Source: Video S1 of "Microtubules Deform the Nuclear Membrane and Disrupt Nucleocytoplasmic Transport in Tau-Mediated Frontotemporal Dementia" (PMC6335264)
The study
The authors make excitatory cortical neurons from human induced pluripotent stem cells, some carrying mutations in MAPT, the gene for the microtubule-associated protein tau, that cause frontotemporal dementia, and compare their cell biology with controls.

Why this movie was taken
To follow growing microtubules live in the cell bodies of each genotype. Neurons about 100 days in culture were transfected with GFP-EB3 (green), which binds the plus ends of growing microtubules, and imaged 48 h later by confocal at 1 frame per second with a 63x objective. The caption lists a non-demented control, a MAPT P301-isogenic control, two lines with the splicing mutation MAPT IVS10+16 (A and B), and the missense mutant MAPT P301L. The genotype is printed at the top: the first frame is the non-demented control, the last MAPT P301L, so the clips appear to run one after another. The printed clock reads 00:00 at first and 03:19 at last (min:s) and probably restarts with each clip. No scale bar is visible in the two frames seen.

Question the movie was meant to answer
How and where do growing microtubule ends move in the cell body, and does this differ between genotypes?

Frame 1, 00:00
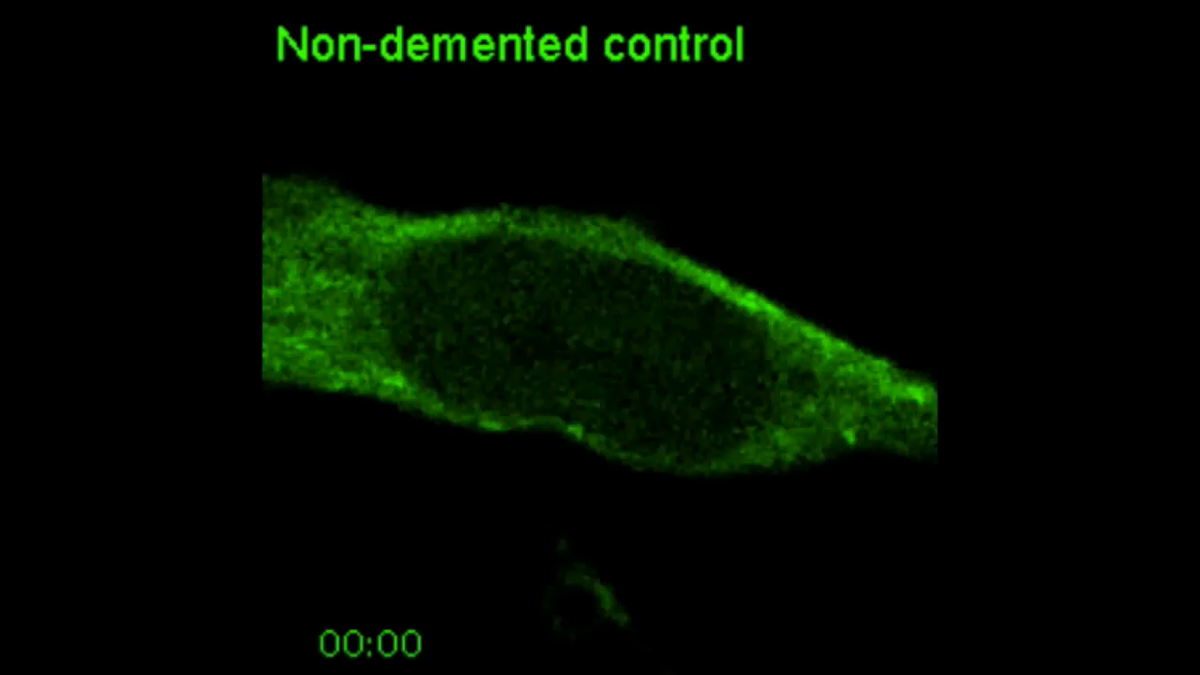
This human cortical neuron houses its nucleus in a cell body that continues into broad processes at both ends, with microtubules running through the cytoplasm between nucleus and plasma membrane. Microtubules grow by adding GTP-tubulin at their plus ends; EB3 recognises the freshly added, not yet fully hydrolysed stretch and falls off as it ages, so GFP-EB3 normally marks a growing end as a moving comet. Tau binds along the microtubule lattice and is concentrated mainly in axons in healthy neurons. In other work, IVS10+16 raises the share of four-repeat tau, while P301L weakens microtubule binding and favours aggregation; both can bring tau into the cell body. The experiment asks whether that alters where microtubules grow and whether they push on the nucleus.

In this control, GFP-EB3 fills the cytoplasm and is largely excluded from the nucleus, which appears as a long, dim oval with a mostly smooth outline. EB3 is strongest in the thin cytoplasm along one flank, probably where microtubules run in parallel past the nucleus, although lattice binding by overexpressed EB3 could add to this. A compact spot near the narrowing process may be a growing end, but a single frame cannot show growth or direction.

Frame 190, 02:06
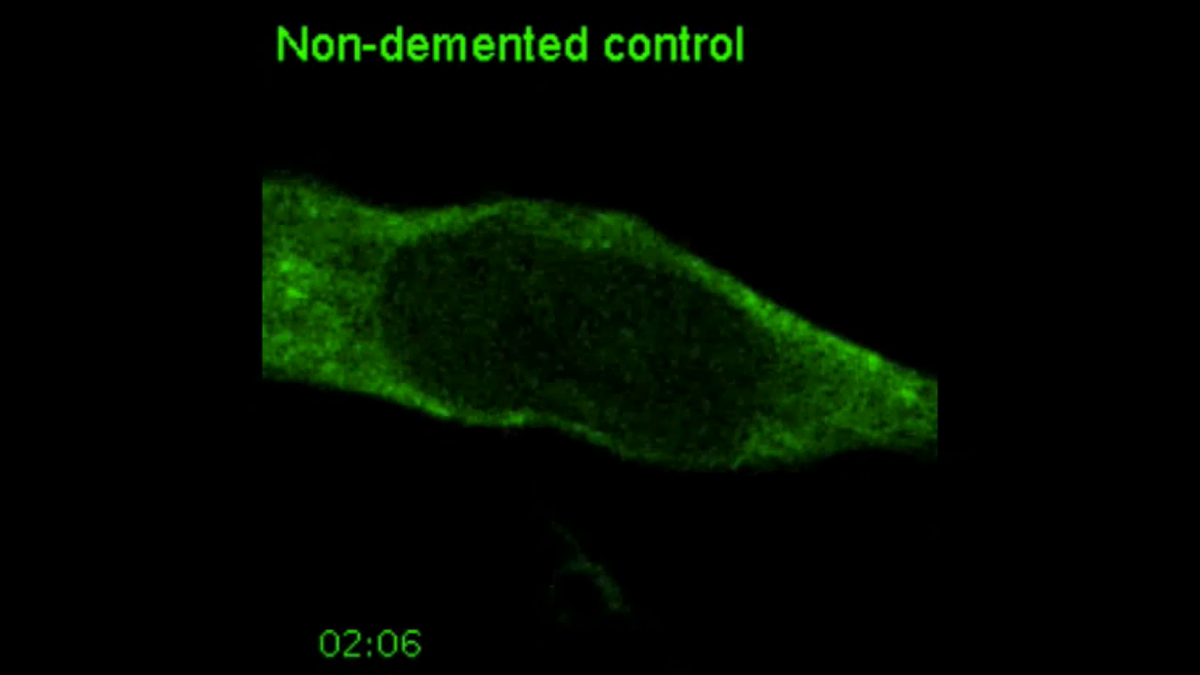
The control neuron keeps renewing its microtubule ends and sends them past the nucleus in one direction while the nucleus holds its shape. Compact GFP-EB3 spots enter the thin cytoplasm on both nuclear flanks from the broad-process side and run toward the narrowing process, advancing by about 1% of the nuclear length each second. One on the EB3-rich flank can be followed from 00:00 to 00:58 and reaches the narrowing process. Movement at this speed fits growing plus ends rather than drifting aggregates. The flanks therefore hold nearly uniformly oriented microtubules, plus ends toward the narrowing process. In other neurons axons have uniformly plus-end-out microtubules and dendrites mixed ones (PMC4947180), so that process may be the axon, but this is a guess. In the interior of the broad process the spots are crowded and show no clear net direction.

The EB3-rich flank persists, consistent with a lasting microtubule array along which new ends grow. The nuclear outline stays a largely smooth oval, with no new deep fold, so growth close to the nucleus does not visibly deform it here. Probably the lamina resists these small forces, or most microtubules skirt the envelope.

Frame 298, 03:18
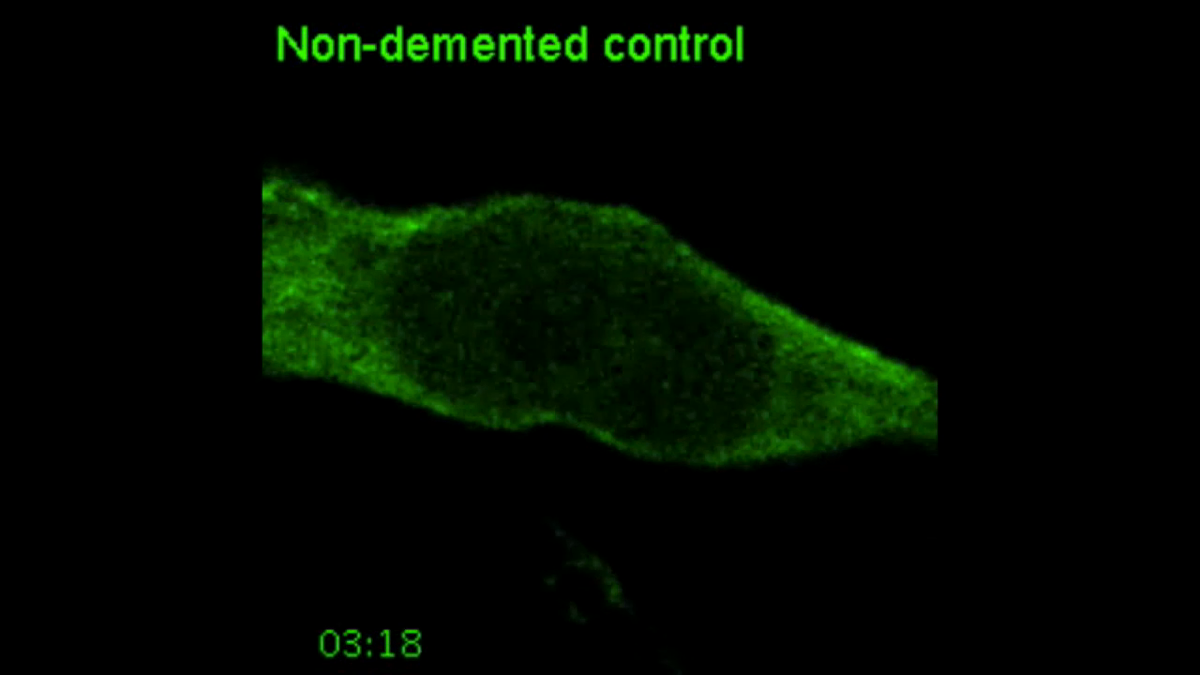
The control neuron keeps growing microtubules along the cell edge and past its nucleus, without visibly indenting the nucleus. The one-way traffic toward the narrowing process continues on both flanks: GFP-EB3 ends follow one another along the shoulder of the cell body from about 02:16 to 02:46, and streaks bend with the shoulder membrane as they advance. On the opposite flank one end advances steadily from about 01:40 to nearly 03:00 and passes along most of the nuclear length, so single microtubules here can keep growing for more than a minute without collapsing. Their alignment suggests that the cortex and existing bundles guide growth past the nucleus, giving the ends little occasion to push against it head-on.

The cytoplasm between nucleus and shoulder thins to roughly half between about 02:12 and 02:56 and stays thin, first at the broad-process end, so the nucleus has probably shifted or rotated slightly, although focus drift could look the same. The shallow concavity on the opposite flank persists and follows the cell margin, unlike a fold pushed in by individual microtubules.

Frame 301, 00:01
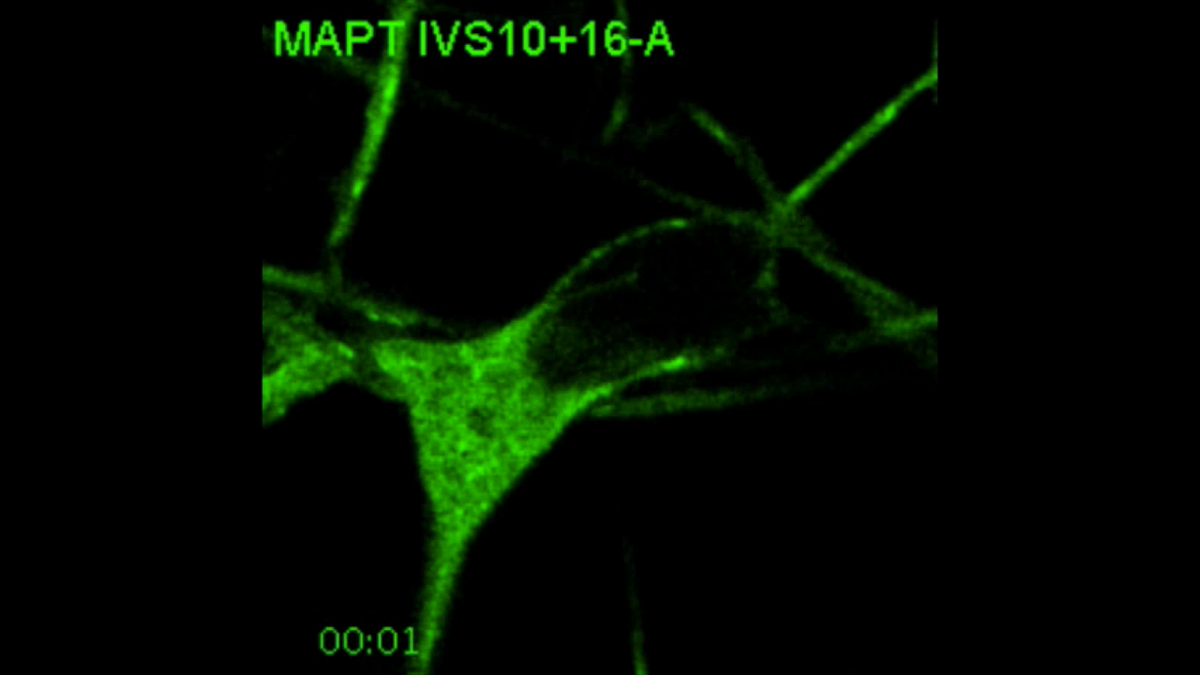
The movie has switched to a different neuron, carrying MAPT IVS10+16, so nothing here is a change in the control cell. This neuron keeps most of its cytoplasm to one side of the nucleus, in a wedge that tapers into a process, while only a thin cytoplasmic rim encloses the large, EB3-poor nucleus. Compact GFP-EB3 spots lie in the rim on both flanks of the nucleus and are probably growing ends, so microtubules here may also grow close to the envelope.

Unlike in the control, a fine EB3-containing strand leaves the cytoplasm where it meets the nucleus and runs a short way across the nuclear area. It could be microtubule-containing cytoplasm in a fold of the envelope, which is what outward-pushing microtubules would produce, but a strand or neurite passing above or below the nucleus would look similar. Persistence, and comets entering it, would favour a fold. The small round gap in the cytoplasm is probably an organelle or vacuole excluding EB3.

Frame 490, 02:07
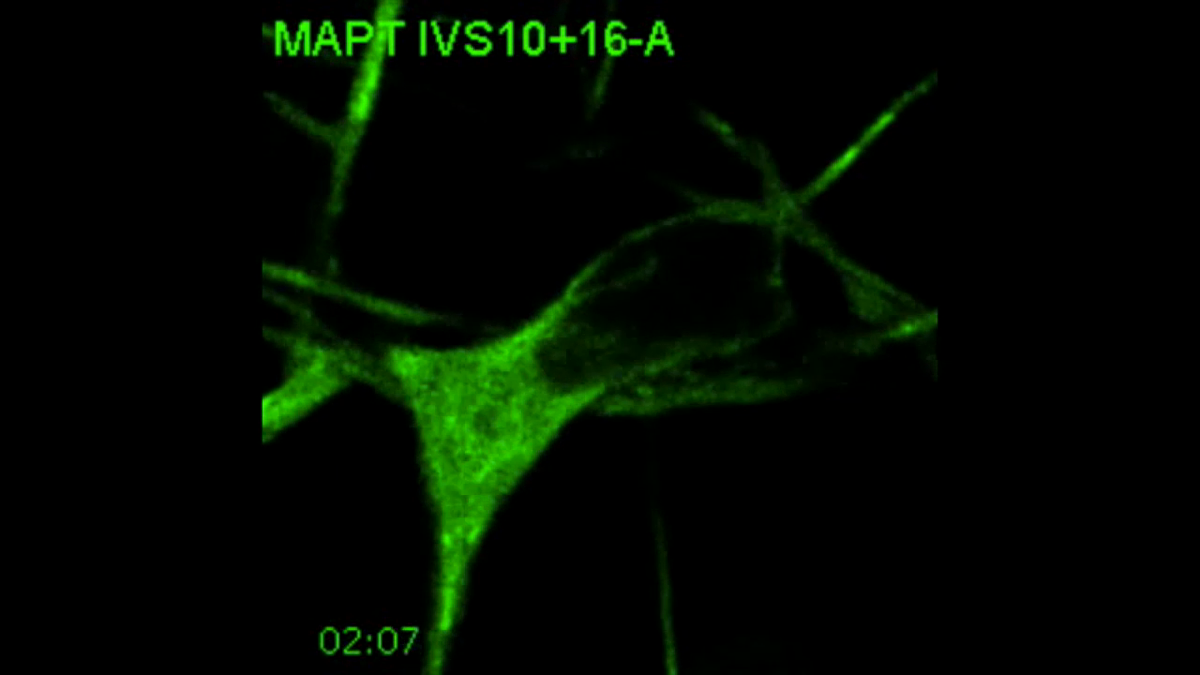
The IVS10+16 neuron sends growing microtubule ends away from its cytoplasmic wedge, along both nuclear flanks and into the tapering process, and at least one enters the strand that crosses the nuclear area. An elongated GFP-EB3 spot gathers where the strand leaves the cytoplasm at 00:07–00:13, moves into it by 00:19 and fades about a third of the way along. Separately, a compact spot brightens at the strand's tip from 00:21 to about 00:31 and again, abruptly, from 00:45 to about 01:05. Neither tip spot was seen travelling along the outer part of the strand, so these ends may have reached the tip from above or below the optical plane, or stalled there. Persistence and a comet entering at the base favour a microtubule-containing fold of the envelope, but a process over or under the nucleus is still possible. The strand does not clearly lengthen, so microtubules may maintain an existing fold rather than deepen it here.

Ends also run out along the rim from the wedge, one of them passing the base of the strand between about 01:37 and 02:03. The bright far-rim spot at 00:43 lies where another neurite meets this cell, so it may belong to that neurite. From 01:11 a streak travels down into the tapering process, and others follow it, so growth is not confined to the nucleus.

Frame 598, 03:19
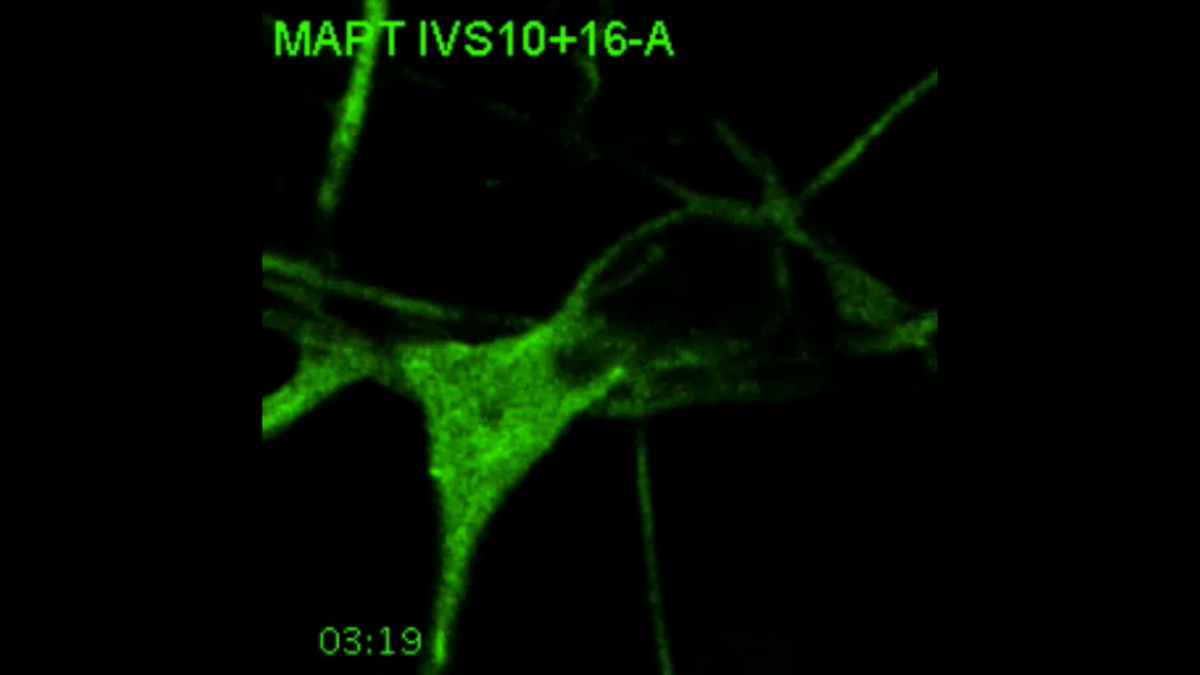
The IVS10+16 neuron keeps growing microtubules past the nucleus and out into its process, while the strand across the nuclear area persists without clearly lengthening. A bright GFP-EB3 end climbs the rim from the wedge between 02:35 and 02:57 and passes the base of the strand without entering it. The strand still ends blindly at 03:19, with only a weak EB3 accumulation at its tip, and no bright tip spot returns. This fits an existing envelope fold occupied now and then by microtubules more than one being actively deepened, though an overlying process remains possible.

In the tapering process, two ends travel outward side by side, from its base at about 02:01 to well along the shaft by 02:29, where their signals merge. Microtubules there therefore grow with their plus ends away from the cell body.

From about 02:15 a band of EB3-containing cytoplasm separates a small EB3-poor pocket beside the wedge from the rest of the nuclear area and then persists, and by 03:19 a bright cytoplasmic finger lies along the lower nuclear flank. Nuclear lobing could produce this arrangement. However, a faint EB3 haze already covered this part of the nucleus, and the cell shifts over the same period, so cytoplasm coming into focus above or below the nucleus may explain it.

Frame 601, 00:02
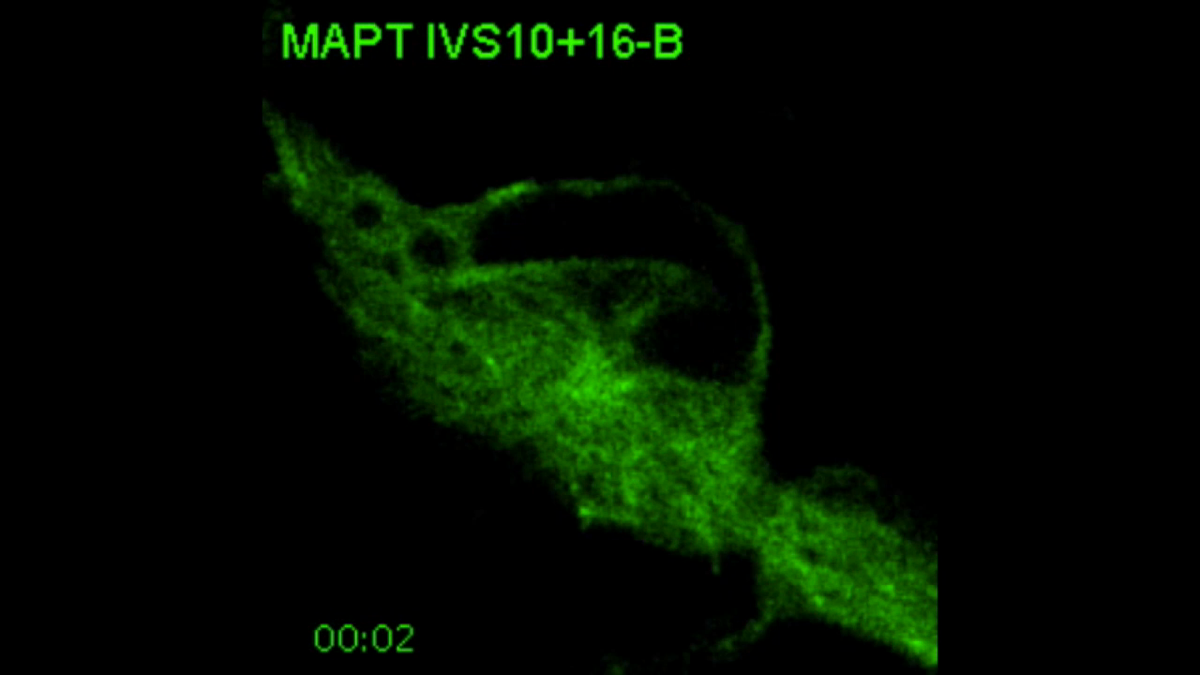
The movie has moved to a neuron from the second IVS10+16 line, so the differences from the last frame are between cells. This neuron's nucleus appears deeply lobed: a broad tongue of EB3-containing cytoplasm enters from the main cytoplasmic mass and partly separates a long EB3-poor lobe from a smaller, rounder one, with a thin rim of cytoplasm enclosing both. Fine fibres run along the tongue, and a short strand projects between the lobes, suggesting that microtubules occupy the invagination. This is a much larger intrusion than the single strand in line A, but cytoplasm lying over or under a dented nucleus could look similar in one plane.

GFP-EB3 is densest at the mouth of the indentation, where fibres seem to converge; this is probably a centrosome- or Golgi-associated nucleation site that could send microtubules toward the nucleus. Comets emerging from it would support that. The small round gaps near one process are probably vacuoles or other organelles.

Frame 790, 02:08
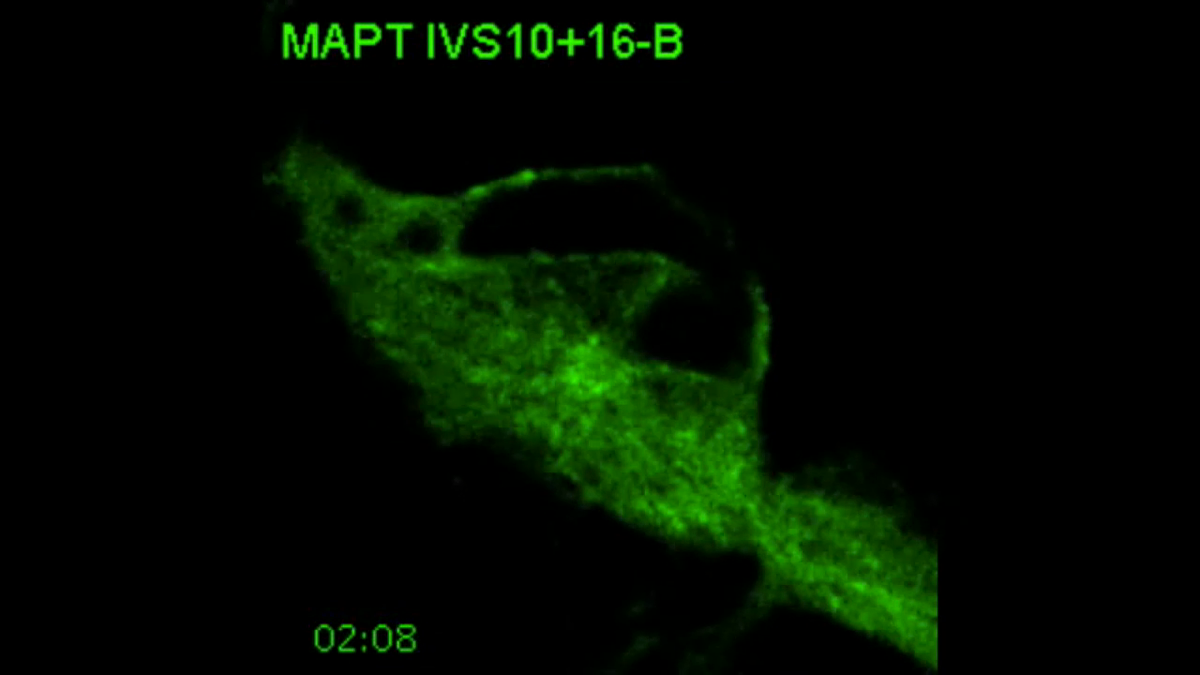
The hub at the mouth of the indentation sends growing microtubules outward in all directions, including into the tongue between the nuclear lobes. GFP-EB3 spots and streaks around the hub move away from it throughout, by roughly 1% of the nuclear length each second, so plus ends grow away from this site, as expected of a centrosome- or Golgi-associated nucleation centre. Streaks fan from it into the tongue at 00:24–00:44, and one reaches the tongue's border with the long lobe by 00:28.

Along the border with the smaller lobe, EB3 ends run from the hub side to the hooked tip, for example from about 00:40 to 01:10 and again from about 01:32 to 01:50. Along the border with the long lobe, many run away from the tip, toward the process with the vacuoles. Ends that reach the envelope thus appear to glide along the fold rather than push into it head-on. The tongue does not clearly deepen, suggesting that microtubules maintain or strain an established fold.

In the outer rim, ends move in both directions, while a bright spot stays at nearly the same place from about 01:04 and is probably a local cytoplasmic thickening. The rim opens a gap farther along by 02:08, which could reflect thinning or focus drift.

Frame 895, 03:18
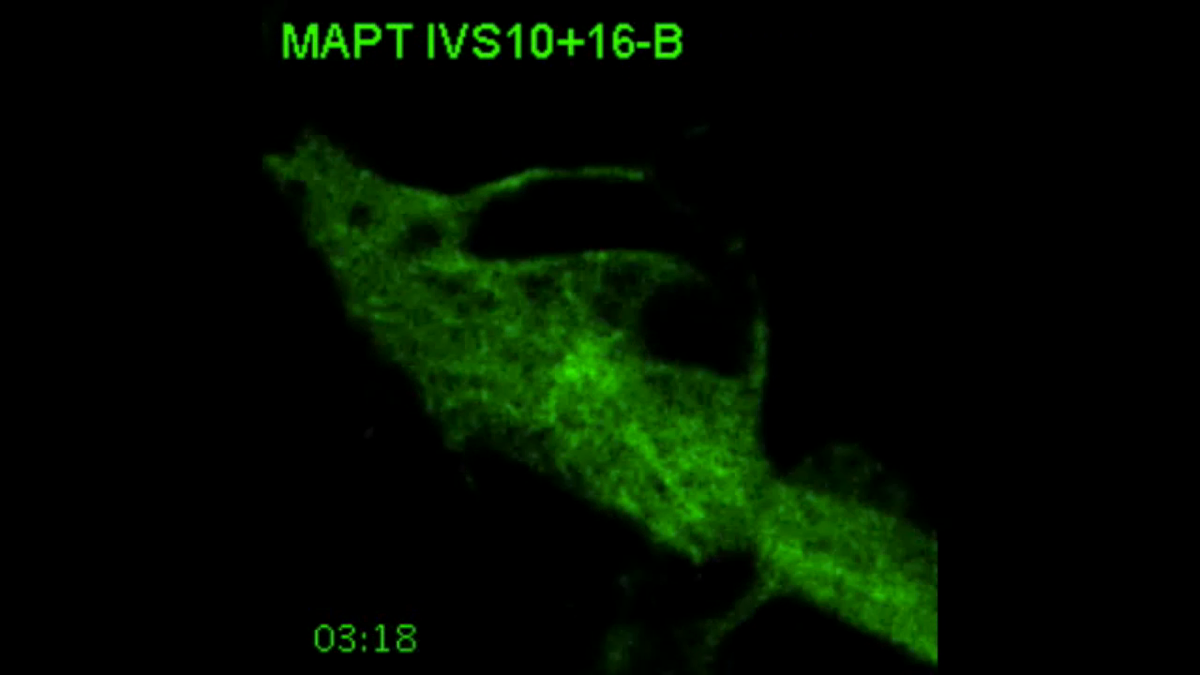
The hub at the mouth of the nuclear indentation remains a persistent centre of microtubule growth, sending ends both toward the nucleus and toward the thick process. A short GFP-EB3 streak joins the hub to the tongue at 02:44. At 02:54 a spot appears between the hub and the process, lengthens away from the hub into a bright streak by 03:02, and remains as a fainter line until 03:18. It is probably a growing bundle, or several ends following one another along the same track, since a single comet would move on.

The tongue persists without deepening, but EB3 along its border with the smaller lobe fades after 02:32, while ends still run along its other border. By 03:18 fibres in the tongue separate EB3-poor pockets, perhaps because microtubules have rearranged or focus has shifted to where cytoplasm only thinly overlies the nucleus. So the fold looks stable, while its microtubules are not.

In the outer rim, the stationary spot weakens at about 02:44. A separate spot appears farther along at about 02:50 and moves back toward the process with the vacuoles by 03:10, as a growing end would. The rim therefore carries growing microtubules as well as a fixed thickening, while the gap beyond them stays open.

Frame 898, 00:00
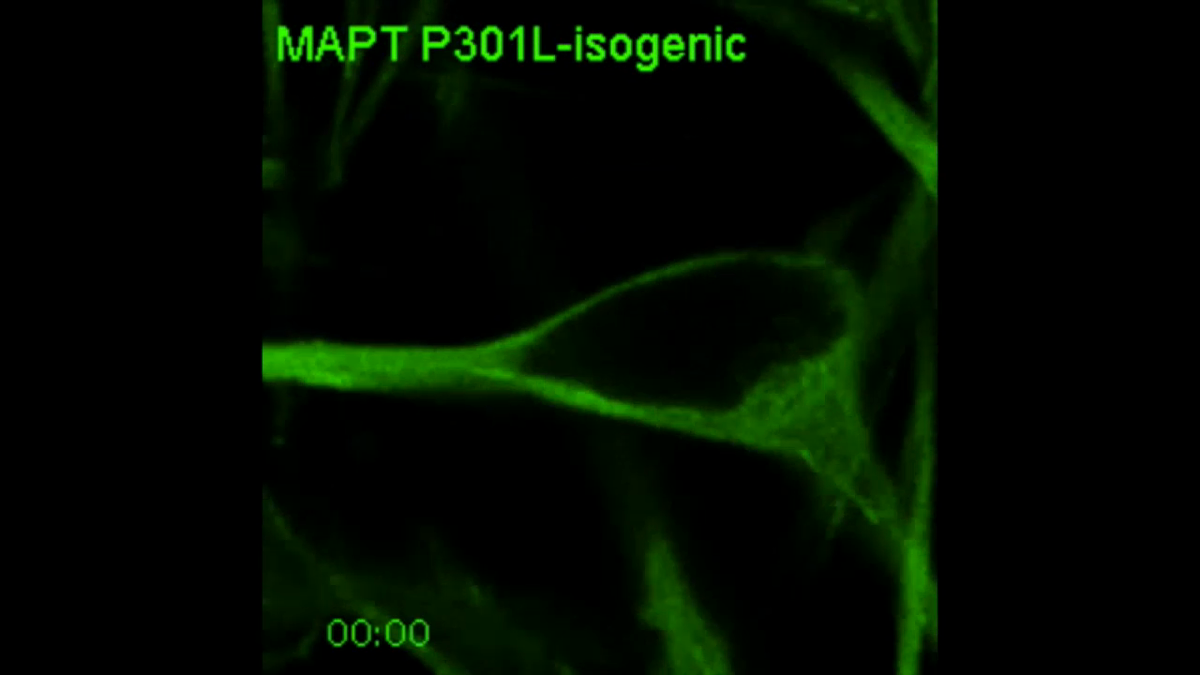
The movie has moved to a neuron from the P301L-isogenic control line, so nothing here continues the IVS10+16 cell. An isogenic control normally shares the mutant's genetic background but lacks the mutation, which makes this the closest comparison for the P301L neuron.

This neuron's large, EB3-poor nucleus fills most of a teardrop-shaped cell body and tapers toward a thick process. Cytoplasm runs past both flanks, as a very thin rim on one side and a thicker band on the other, and the two merge into the process; microtubules are probably channelled along these routes. GFP-EB3 is brightest in the band near the process, perhaps from bundled microtubules.

At the blunt end, a cytoplasmic wedge bulges broadly against the nucleus, but no narrow strand or deep tongue enters it, unlike in the IVS10+16 cells. The bulge could simply be where organelles crowd the nucleus. A small bright spot at the wedge's outer edge may be a growing end, if it proves transient.

